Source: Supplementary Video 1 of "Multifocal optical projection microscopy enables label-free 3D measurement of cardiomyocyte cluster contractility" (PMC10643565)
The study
The authors add an electrically tunable lens to a home-built optical projection tomography microscope, so focus can be shifted without moving the sample, and use optical flow on label-free videos to measure the motion of clusters of cardiomyocytes derived from human induced pluripotent stem cells.

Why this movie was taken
It belongs to the rotation experiment. Clusters were embedded in Geltrex hydrogel inside a transparent FEP tube, kept at 37 °C and turned on a rotation stage; no drug is described for this experiment. Transmitted brightfield, 10x/0.28 NA objective, no fluorescent label. Three panels show one cluster at 0°, 45° and 90°, presumably left to right (panels are not labelled), time-aligned to the first contraction. The focal plane and which of the two rotated clusters this is are not stated. The printed clock runs from 0 to 5.95 s over 120 frames, about 0.05 s per frame. No scale bar.

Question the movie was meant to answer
How does the cluster move over time, and does the motion seen depend on the viewing angle?

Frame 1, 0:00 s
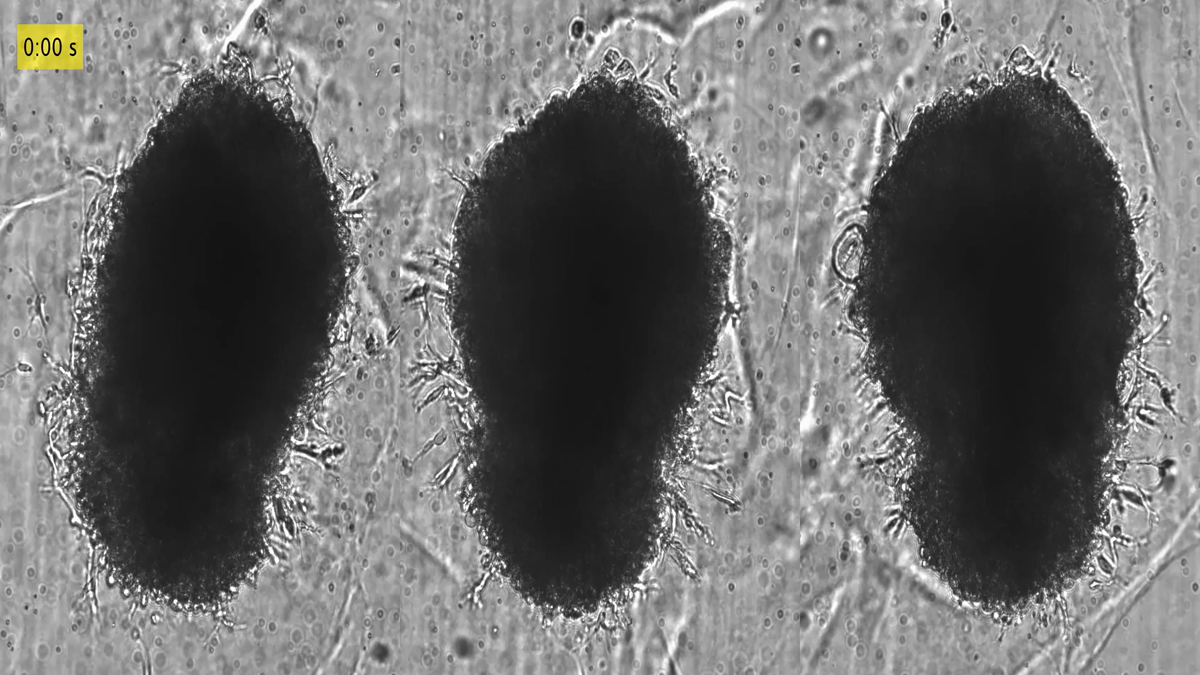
The cluster is a small piece of engineered heart muscle: thousands of human iPSC-derived cardiomyocytes packed together and held in Geltrex, a basement-membrane-like gel. In such tissue, pacemaker-like cells depolarise spontaneously and gap junctions pass the action potential from cell to cell. Calcium entry triggers release from the sarcoplasmic reticulum, and sarcomeres shorten until calcium is pumped away and the tissue recoils. With no drug described, any rhythm here should be intrinsic. Because fibres in these clusters are usually poorly aligned, shortening need not be equal in all directions, so the experiment asks whether one viewing angle captures the beat.

The cluster is elongated, with a broad lobe joined to a narrower one, and its outline and waist differ among the three views, so it is not rotationally symmetric. It is thick enough to block transmitted light, so its motion will be readable mainly at the granular rim. Spindly cells and processes sprout from that rim into the gel, especially around the narrower lobe; they are probably fibroblast-like or other migrating cells, though no label identifies them. They show that the surface is attached to its matrix, which could resist shortening and help recoil. One still cannot reveal contraction; the tissue may be at rest just before its first beat, and this frame is the reference.

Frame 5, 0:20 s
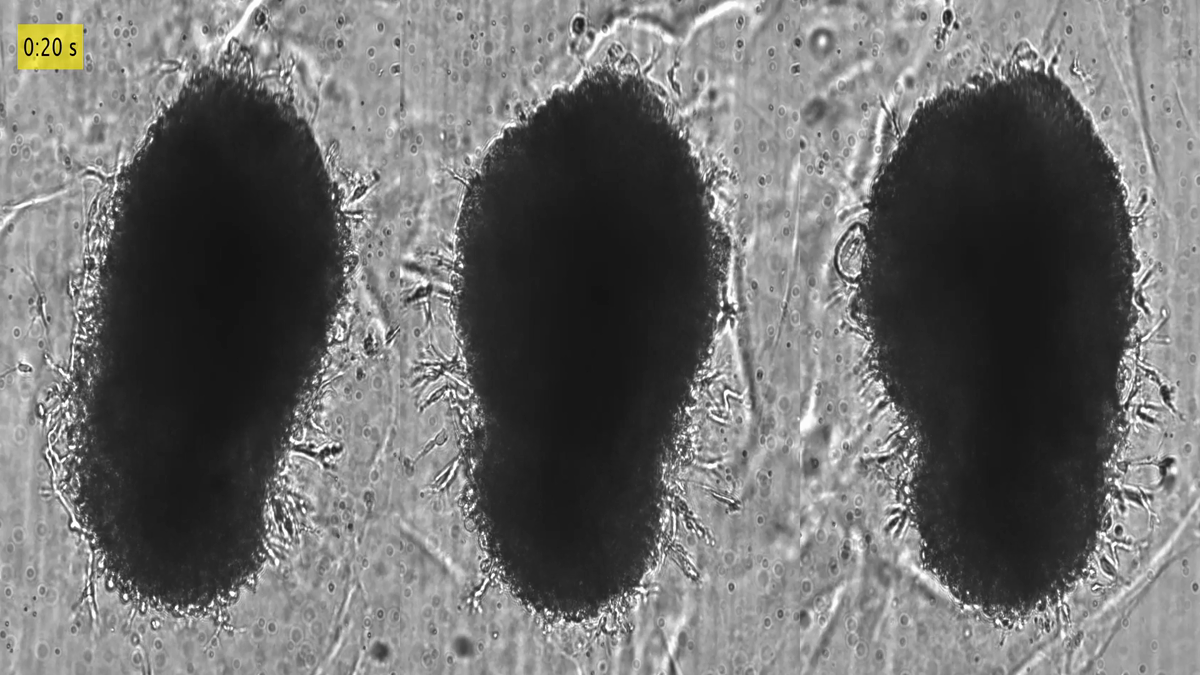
The cluster fires its first beat, which supports the guess that the opening frame showed resting tissue. The rim stays still through 0.10 s. At 0.15 s its granules smear because cells move within one exposure, and by 0.20 s both poles have pushed outward while the flanks of the broad lobe have drawn in. All three views show this, and the cluster is already about 2% longer and slightly narrower.

Lengthening looks odd for muscle, but tissue keeps nearly constant volume over such times. If many cells run around the girth, their shortening would squeeze the cluster longer; recoil from an earlier contraction is the alternative, since no calcium signal is available. An action potential has probably spread through gap junctions, with released calcium driving cross-bridge cycling.

Both poles start moving within about one frame. At conduction speeds known from iPSC-cardiomyocyte tissue, a wave could cross too fast to resolve here, so its origin stays unknown. Matching onset across views reflects the time alignment. Processes rooted near the poles are carried outward with the rim, so the surface is attached to its matrix, while the gel farther out moves little.

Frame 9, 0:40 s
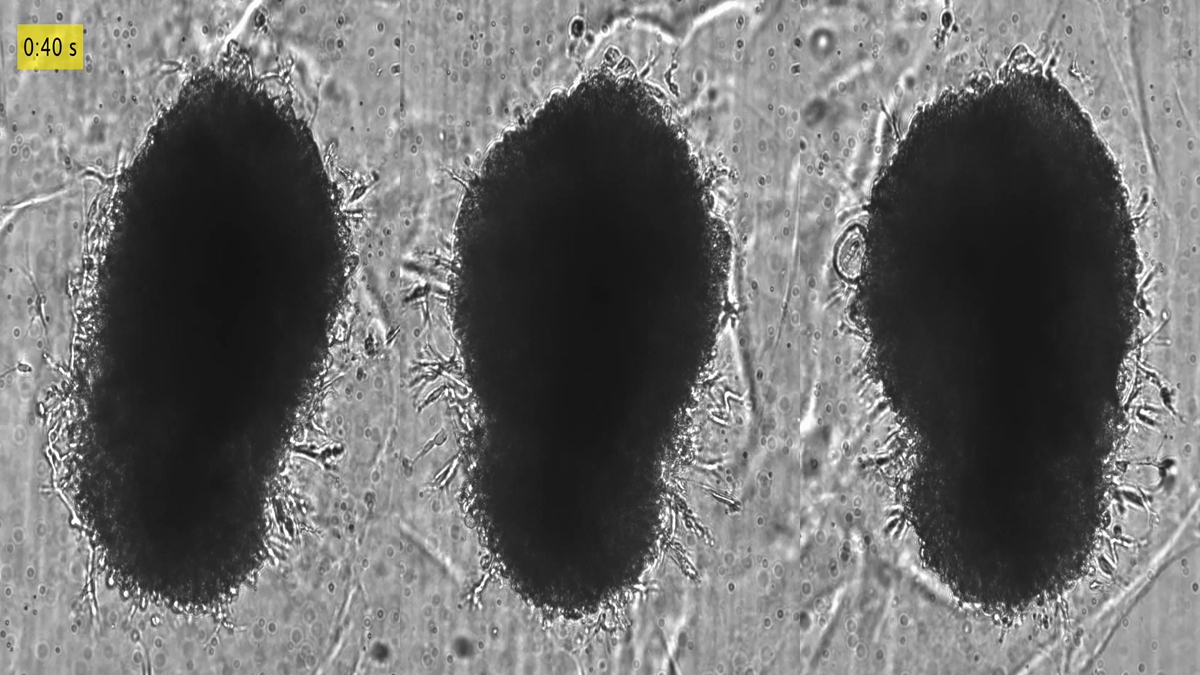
The cluster reaches the turnaround of its first beat and recoils. It is longest at about 0.25–0.30 s, roughly 2.5–3% longer than at the start, and its rim granules sharpen there as movement pauses. Both poles then draw inward and the flanks ease outward, so by 0.40 s only about a quarter to a third of the extension remains. Cytosolic calcium is probably falling as SERCA and the sodium–calcium exchanger clear it, cross-bridges detach, and elastic tissue and stretched gel restore the shorter, wider form.

Because the views are aligned to this beat, their peaks can be compared directly. Lengthening is similar at all angles. The middle of the broad lobe narrows by about 3% in the presumed 45° view and about 2% at 0° and 90°, so sideways motion depends modestly on angle. The narrower lobe hardly narrows at 0° or 45° and mostly slides toward its own pole, so it could be partly pushed rather than contracting as strongly.

Movement falls to about half at a tenth of the cluster's width beyond the poles, so the gel stretches locally.

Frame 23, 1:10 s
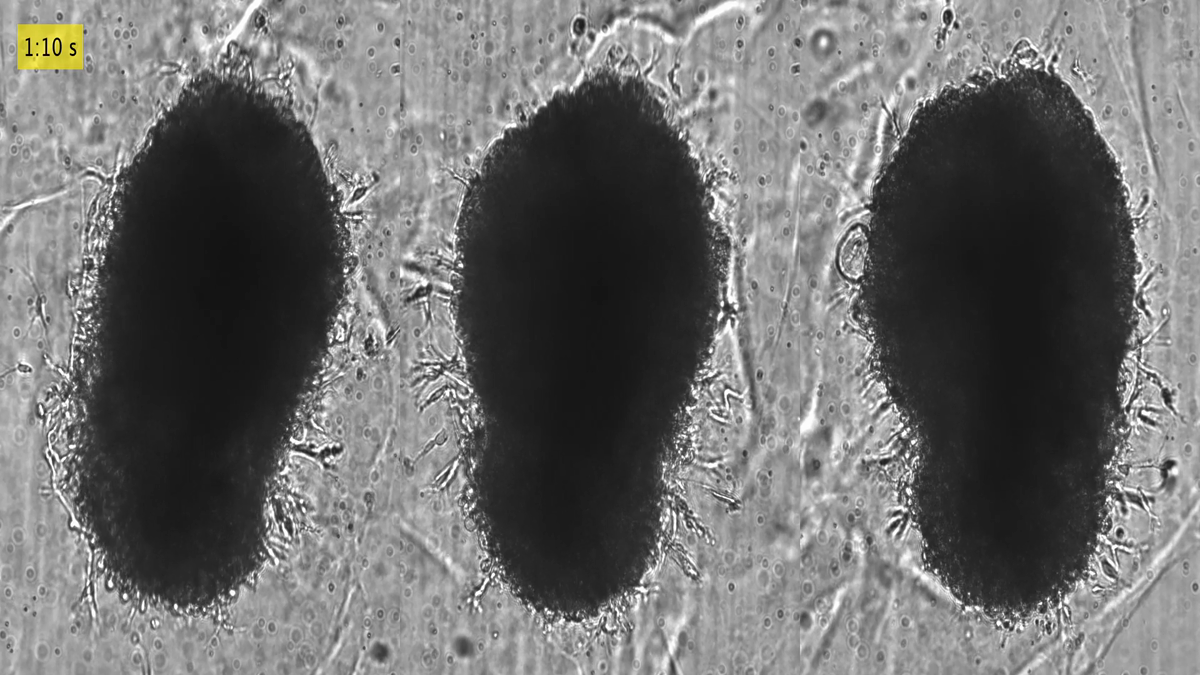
The cluster finishes recoiling by about 0.50 s, rests in its short, wide form for about half a second, and beats again. The stroke appears first in the presumed 90° view at 1.00 s, then at 45° by 1.05 s and at 0° by 1.10 s. Again the poles push outward, with granules streaked along the long axis, and the flanks of the broad lobe draw in.

The long still pause and brief excursion favour the wide form as diastole and the long, narrow form as contraction, with a new action potential probably releasing calcium and engaging cells around the girth. With no drug described, the repeat fits an intrinsic pacemaker.

At 1.10 s the 90° view is at full extension, 45° is about two thirds of the way and 0° has barely begun. One cluster cannot be in three phases at once, so the views were probably recorded during different beats with slightly different intervals. The weaker narrowing at 0° at this moment therefore reflects timing rather than viewing angle.

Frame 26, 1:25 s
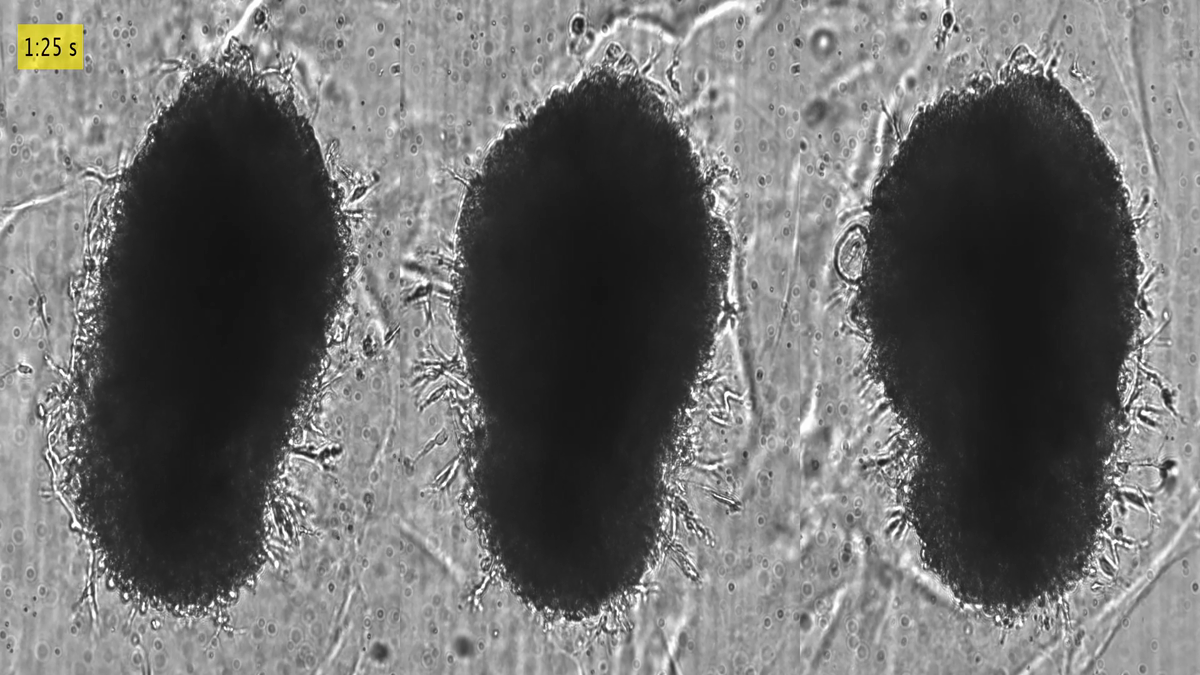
The cluster passes the turnaround of its second beat and starts to relax, one view after another. In the presumed 90° view it is longest at 1.10–1.15 s, and the broad-lobe pole then draws quickly inward with its granules streaked along the long axis; by 1.25 s about three quarters of the extension is gone. At 45° the tissue is longest at 1.15–1.20 s and has given back about a quarter by 1.25 s. At 0° it peaks near 1.20 s and has only just turned.

The extended form lasts barely 0.1 s before it reverses, as expected for a twitch whose calcium is cleared at once rather than for a sustained contraction. Falling calcium probably lets cross-bridges detach, and strained tissue and gel pull the cluster back to its shorter, wider form. The reverse assignment cannot be excluded without a calcium signal.

The return is most advanced at 90° only because that recording started this beat first. All three views make the same movement.

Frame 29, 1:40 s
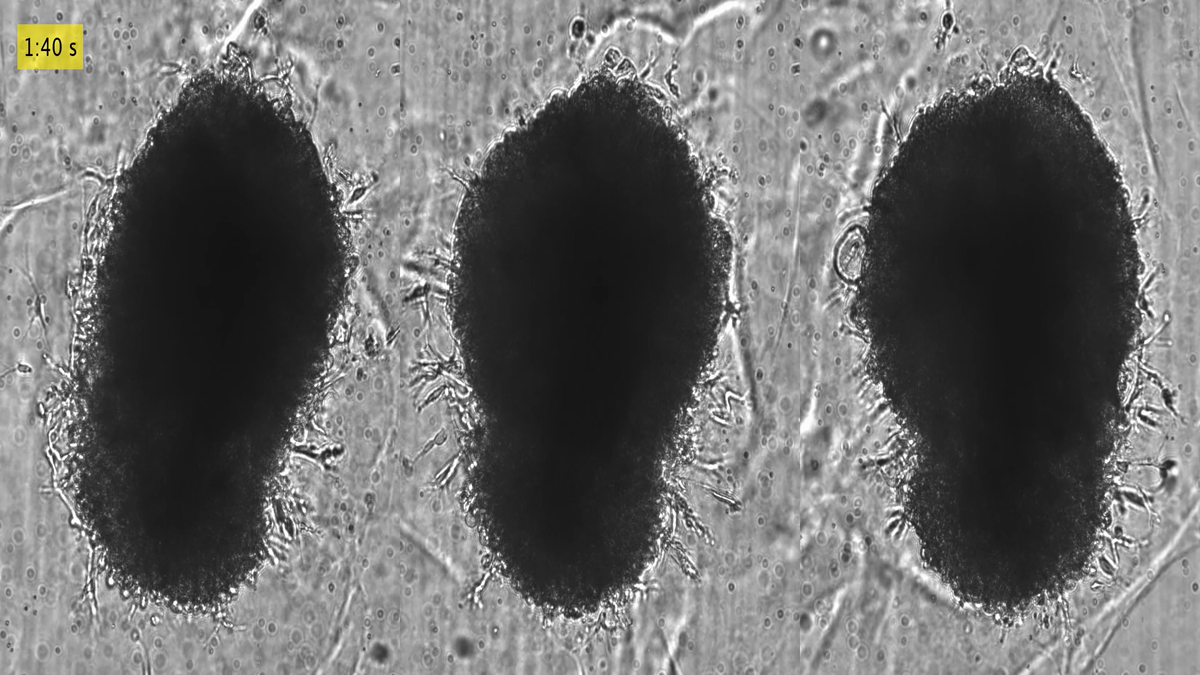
The cluster finishes relaxing from its second beat in all three views. At 45° and 0° most of the return happens between 1.25 and 1.35 s, when granules at the broad-lobe pole are most smeared; by 1.40 s they are sharp and only about a tenth of the extension remains. At 90°, which turned first, the tissue has almost settled by 1.35 s.

The fast recoil is followed by a slower creep back to the wide form over the next 0.1–0.2 s. Probably most cross-bridges have detached once SERCA and the sodium–calcium exchanger have lowered calcium, and the slow remainder may be viscoelastic relaxation of tissue and gel.

The movement runs opposite to that at 0.15–0.25 s and matches the return at 0.30–0.40 s, so each beat is one lengthening stroke and one recoil, together about 0.3 s long. The return is as clear at 0° as at 90°, so the main lengthwise motion is not hidden from either angle.

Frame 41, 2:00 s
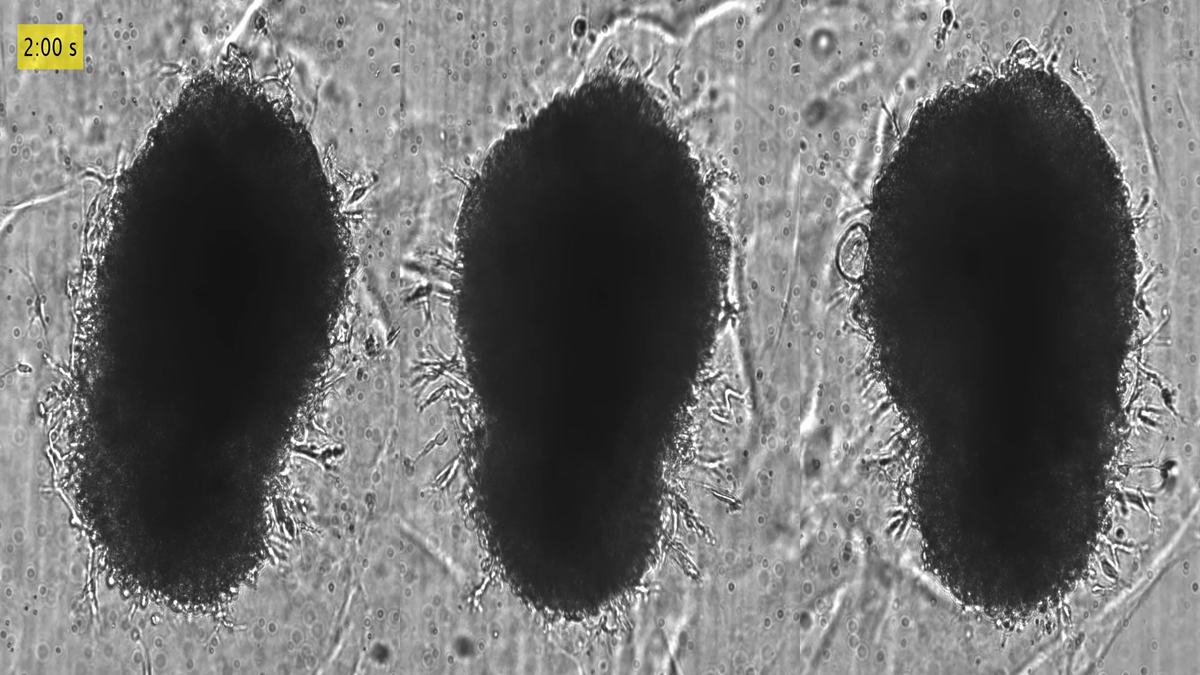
The cluster rests for about 0.45 s, then beats a third time, seen first in the presumed 90° view. There the rim stays still through 1.80 s. Granules at the broad-lobe pole streak along the long axis at 1.85–1.90 s, and by 1.95–2.00 s the poles are fully extended and the broad lobe's flanks drawn in.

This onset follows the last by about 0.86 s, the same as the first interval, suggesting a regular intrinsic pacemaker near 70 beats per minute in this recording. Long pauses in the wide form again favour it as diastole, with cells around the girth probably squeezing the cluster longer as calcium rises.

At 45° the same stroke starts only at 1.95–2.00 s and is less than half complete, while at 0° the tissue is still at rest. The lag between views has grown since the second beat, as separate recordings with different beat intervals would predict, so the absence of narrowing at 0° at this moment says nothing about angle.

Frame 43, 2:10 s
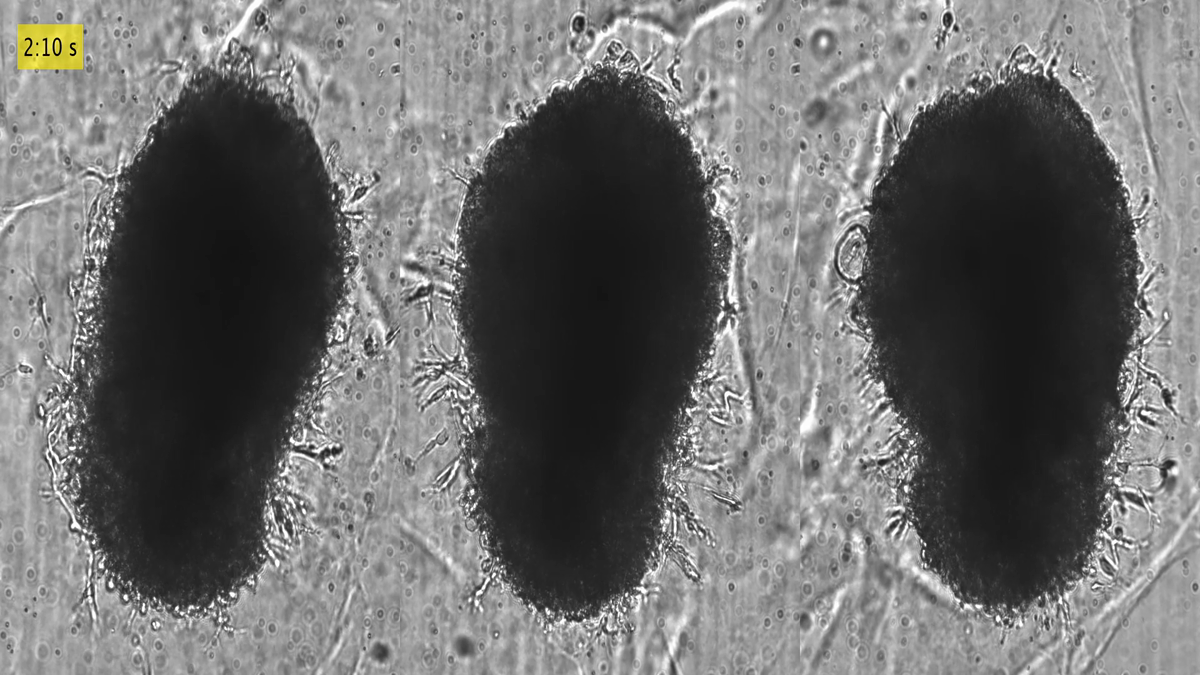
The cluster passes through its third beat with the three views at three different phases. In the presumed 45° view the tip granules, streaked at 2.00 s, sharpen as the poles reach full extension by 2.10 s, so cells there are finishing the lengthening stroke. In the presumed 90° view the broad-lobe pole has already drawn back about two thirds of the way, with streaks along the long axis and flanks easing outward, which looks like relaxation as SERCA and the sodium–calcium exchanger lower cytosolic calcium. At 0° the stroke has just begun: the rim starts to move at 2.05 s, and by 2.10 s the tissue is about three quarters extended.

One cluster cannot shorten and relax at once, so the views were recorded during different beats. Aligned only at the first contraction, they drift apart because the pacemaker interval differs between recordings. Comparing views at one clock time can therefore confuse beat phase with direction.

Processes close to the poles ride outward with the rim, while the gel farther out moves little.

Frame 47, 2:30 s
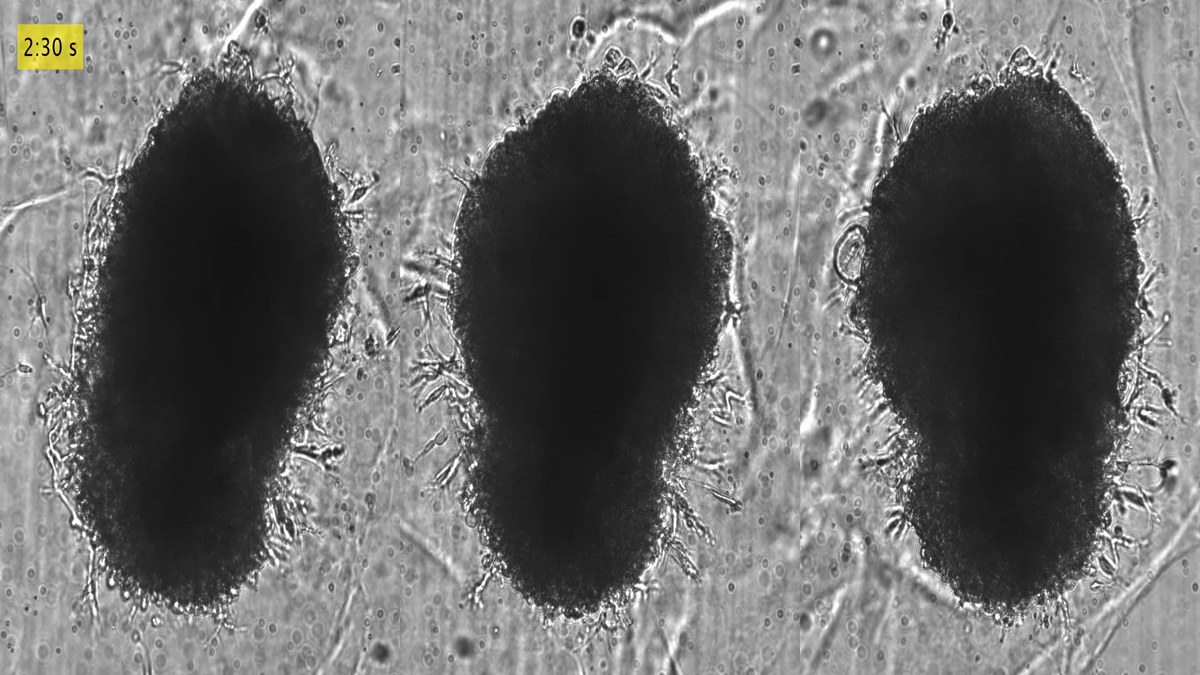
The cluster relaxes from its third beat in the two views that lagged. In the presumed 45° view the broad-lobe pole begins to draw inward after 2.10 s. Granules there streak along the long axis most strongly at 2.20–2.25 s and are mostly sharp by 2.30 s, while the broad lobe's flanks ease outward. The fast part of recoil lasts roughly 0.1 s, then slows. Falling cytosolic calcium is probably letting cross-bridges detach, so strained tissue and gel restore the shorter, wider form.

At 0° the tissue is longest at 2.15–2.20 s and then follows the same course, with about a third of its extension left at 2.30 s. The presumed 90° view started this return about two frames before 45° and has settled. Because each view repeats the sequence rather than moving differently, this supports a beat-timing offset between separately recorded views. A true angular difference should be judged at matched phases.

Processes beside the poles return with the rim, while the gel farther out barely moves, so deformation stays concentrated near the cluster.

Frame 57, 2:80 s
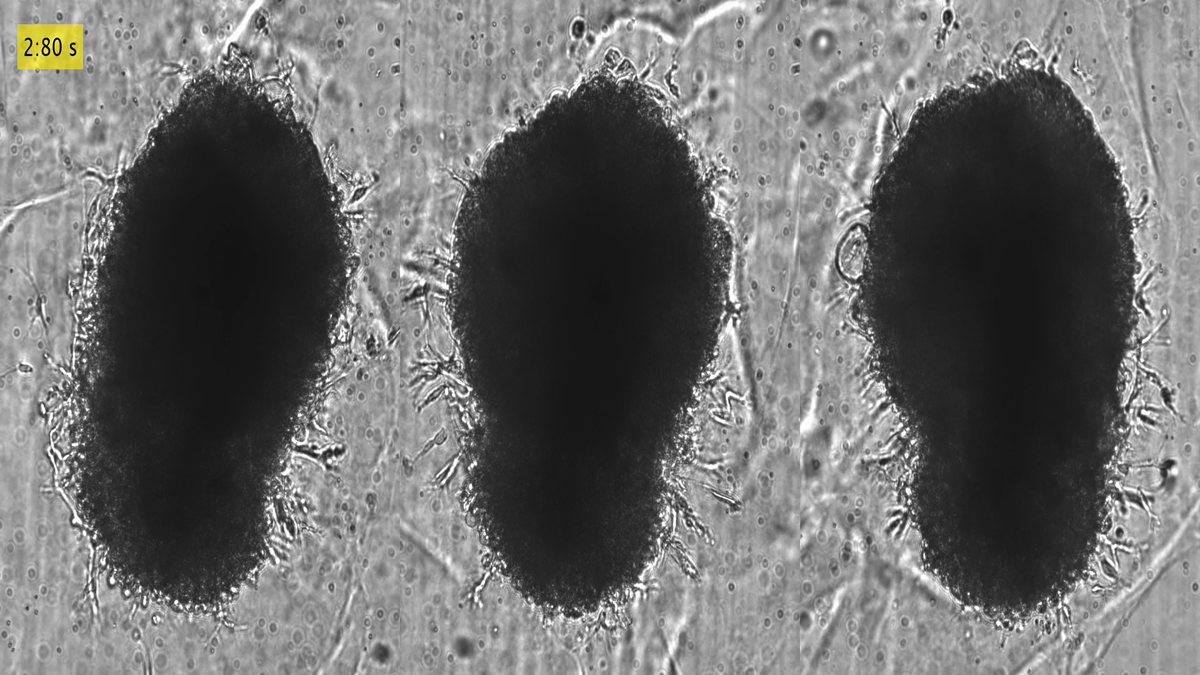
The cluster completes its third recoil, rests, then starts its fourth beat, seen first in the presumed 90° view. At 0° the last of the previous return is over by about 2.40 s. At 90° the rim holds its short, wide form until about 2.70 s. Granules streak strongly along the long axis at 2.75 s, and by 2.80 s the poles are essentially at full extension with the broad lobe's flanks drawn in; slight remaining streaks mark the end of the stroke. A new action potential has probably released calcium and engaged cross-bridges, with girth-wise shortening squeezing the cluster longer.

This onset comes about 0.86 s after the previous one, repeating the earlier intervals closely, which supports a steady intrinsic pacemaker and the wide form as diastole.

The 45° and 0° views are still at rest at 2.80 s, as expected if they were recorded during different beats, so their stillness says nothing about direction. At 90° the narrower lobe swings slightly to one side as it slides toward its pole, rather than closing in from both sides. Processes attached to the rim move with it.

